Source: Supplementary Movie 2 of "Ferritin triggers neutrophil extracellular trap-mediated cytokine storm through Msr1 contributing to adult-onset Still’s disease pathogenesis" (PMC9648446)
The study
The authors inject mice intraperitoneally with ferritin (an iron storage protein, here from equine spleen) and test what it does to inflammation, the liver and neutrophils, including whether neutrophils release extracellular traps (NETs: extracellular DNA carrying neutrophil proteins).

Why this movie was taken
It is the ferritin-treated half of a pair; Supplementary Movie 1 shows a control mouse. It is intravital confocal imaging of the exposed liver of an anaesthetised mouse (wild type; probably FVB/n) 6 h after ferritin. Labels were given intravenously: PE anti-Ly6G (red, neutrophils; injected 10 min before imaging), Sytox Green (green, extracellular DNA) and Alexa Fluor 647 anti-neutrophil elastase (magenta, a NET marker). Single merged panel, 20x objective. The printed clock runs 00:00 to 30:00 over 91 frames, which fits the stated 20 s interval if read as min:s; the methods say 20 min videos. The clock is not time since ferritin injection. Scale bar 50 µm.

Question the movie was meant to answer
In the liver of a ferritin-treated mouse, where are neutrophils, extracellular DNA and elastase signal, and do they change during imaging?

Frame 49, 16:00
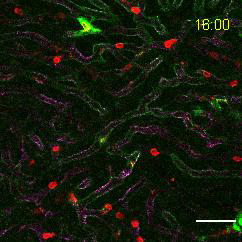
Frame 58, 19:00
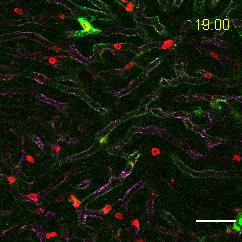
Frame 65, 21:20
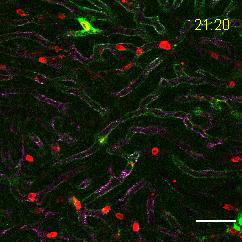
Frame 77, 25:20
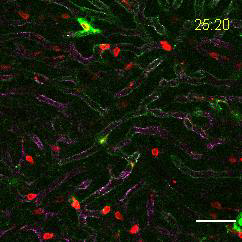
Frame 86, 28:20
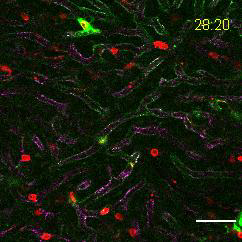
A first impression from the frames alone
Two neutrophils become one compact body that moves as a unit and does not visibly separate for about 14 minutes. Two bright neutrophils are distinct until about 14:20. From about 16:00 they form one compact, strongly Ly6G-positive body, clearly larger than a nearby single neutrophil. It shifts, rounds and elongates as a unit to 30:00 without bulk Sytox uptake. The other close encounter in this field, at 22:40 to 24:40, resolves into two cells within about two minutes, so this association is unusually stable. Possible causes are tight homotypic adhesion, one cell stacked over the other, one leaving out of focus, or engulfment of one neutrophil by the other. The last two would give different cell counts and different meanings. The single plane cannot decide between them, so engulfment is only a guess.

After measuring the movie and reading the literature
Two touching neutrophils pile up, probably without merging
In one inflamed mouse liver, two white blood cells that were already side by side press into a single outline for about 14 minutes; the outline is too bright for one typical cell, so the two most likely overlap, and nothing shows that one cell ate the other, although the movie has no depth information to prove it.

The tests that would settle this, depth stacks and a nuclear or two-colour neutrophil label, cannot be run on this movie. Everything below rests on 1 pair in 1 mouse.

Neutrophils crowd liver sinusoids 6 h after ferritin, so meetings are expected. This one is real. Two Ly6G-positive cells lie side by side from about 07:40, touching on and off. From 14:20 the waist between them closes; the joint outline shortens from 19 to 10 px and broadens from 7 to 9 px. It stays one outline to 30:00, takes up no bulk Sytox and drifts about 10 µm.

The first reader's own test was whether Ly6G falls to that of one cell. The pair gave 16.4 units; the body dips to 12.8 at 16:20-18:20, then returns to about 15, which is 91-99% of the pair at four thresholds. It reaches 15 or more in 20 of 45 frames. Elsewhere this happens in 1 of 522 object-frames, and that one is a known overlap of two cells. In that overlap, at 22:40-23:40, the two cells measured 14.4 before, 13.4-14.8 as one blob and up to 16.3 on parting. Two cells can therefore look like one compact body.

Several results go the other way. The body is below 15 in 25 of 45 frames. Dips as large as its own occur in 2 of 11 other tracks, so the dip proves nothing. Four of 11 tracks brighten by 20% or more, and one elongated object of unknown cell number reaches 14.6. Up to 39% of body pixels are saturated. A cell leaving while the other brightens stays possible (about 16%). The change in axis tilt through a round stage suggests cells sliding around each other, but this was not compared with single cells. Shape fits favoured two parts in single cells too.

Engulfment has no positive evidence: no cup, inner ring or dying target. But brightness cannot separate it from overlap, and resolution cannot exclude it (about 3%). Adhesion, its cause and any effect of ferritin are untested. "Unusually stable" is not supported, since there is only one resolved crossing here and one brief contact in the control.

The paper does not mention the pair; Fig. 2e contains it as one bright oval, and Figs 3-7 do not show the sequence. Intravascular neutrophil clusters are known in lung (PMC8089477), and cannibalism is known from fixed lung (PMC1716176). What is left is one more example of ordinary contact, in another organ.

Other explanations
1. One cell leaves the plane and the remaining one brightens, or another arrives from depth: about 16%. For: signal and area fall by about 22% at frames 50-56; brightening of 20-40% or more is seen in 4 of 11 tracks. Against: the two cells were 9.9 and 7.1 at frame 41, so one would need to gain about 55% or more to reach 15.3; 1 of 11 tracks gained more than 41%, from a dim start; no red halo around the body in the dip (surround 13.4-14.3).
2. Engulfment of one neutrophil by the other: about 3%. For: single rounded outline at frames 62-63. Against: no cup or inner ring is resolved, it re-elongates, and there is no Sytox-positive target. Two whole cells' signal would also fit engulfment, so the brightness test does not separate it from overlap; resolution is too low to exclude it.
3. Fusion or a NETing cell: about 1%. Green stays near background.
4. Display or compression artefact: about 2%. The change is smooth over many frames; clipping can hide the boundary but not cause the approach.

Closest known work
Nearest opened: PMC8089477, mouse lung intravital imaging; intravascular neutrophils slow and aggregate into clusters after E. coli. Same: neutrophil-neutrophil contact inside microvessels. Different: lung, bacteria, many cells. Left as new: only one example of a lasting pair in a ferritin-treated liver.
PMC1716176 (opened): LPS-inflamed mouse lung, electron microscopy, almost half of neutrophils at 24 h with phagosomes, mainly of neutrophil material. Same: shows engulfment is possible in principle. Different: fixed tissue, apoptotic or necrotic remains, no live uptake.
PMC11493610 (opened): review; swarming clusters and direct contact are well known. No such pair in the passages read.
PMC10897202 (opened): endotoxaemic liver sinusoids; the aggregates found are vesicles or platelets.
PMC8298094 (opened): zebrafish swarms; no match for engulfment terms.
PMC4965216 (not opened, abstract): homotypic neutrophil aggregation in vitro.
No paper on a lasting neutrophil pair in liver sinusoids appeared in checks.

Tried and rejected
Signal dip as a sign of overlap: dropped, because 2 of 11 other tracks dip as much. Gaussian fits: two parts also favoured in several single cells. Kymograph: shows convergence, cannot resolve overlap. Ring search for a departing out-of-focus cell: nothing found, but no known departing cell was available to calibrate it. Control movie: too few cells. "Unusually stable": one resolved crossing here and one brief contact in the control, so no rate can be given. Anti-Ly6G crosslinking as a cause: nothing useful found, untested.

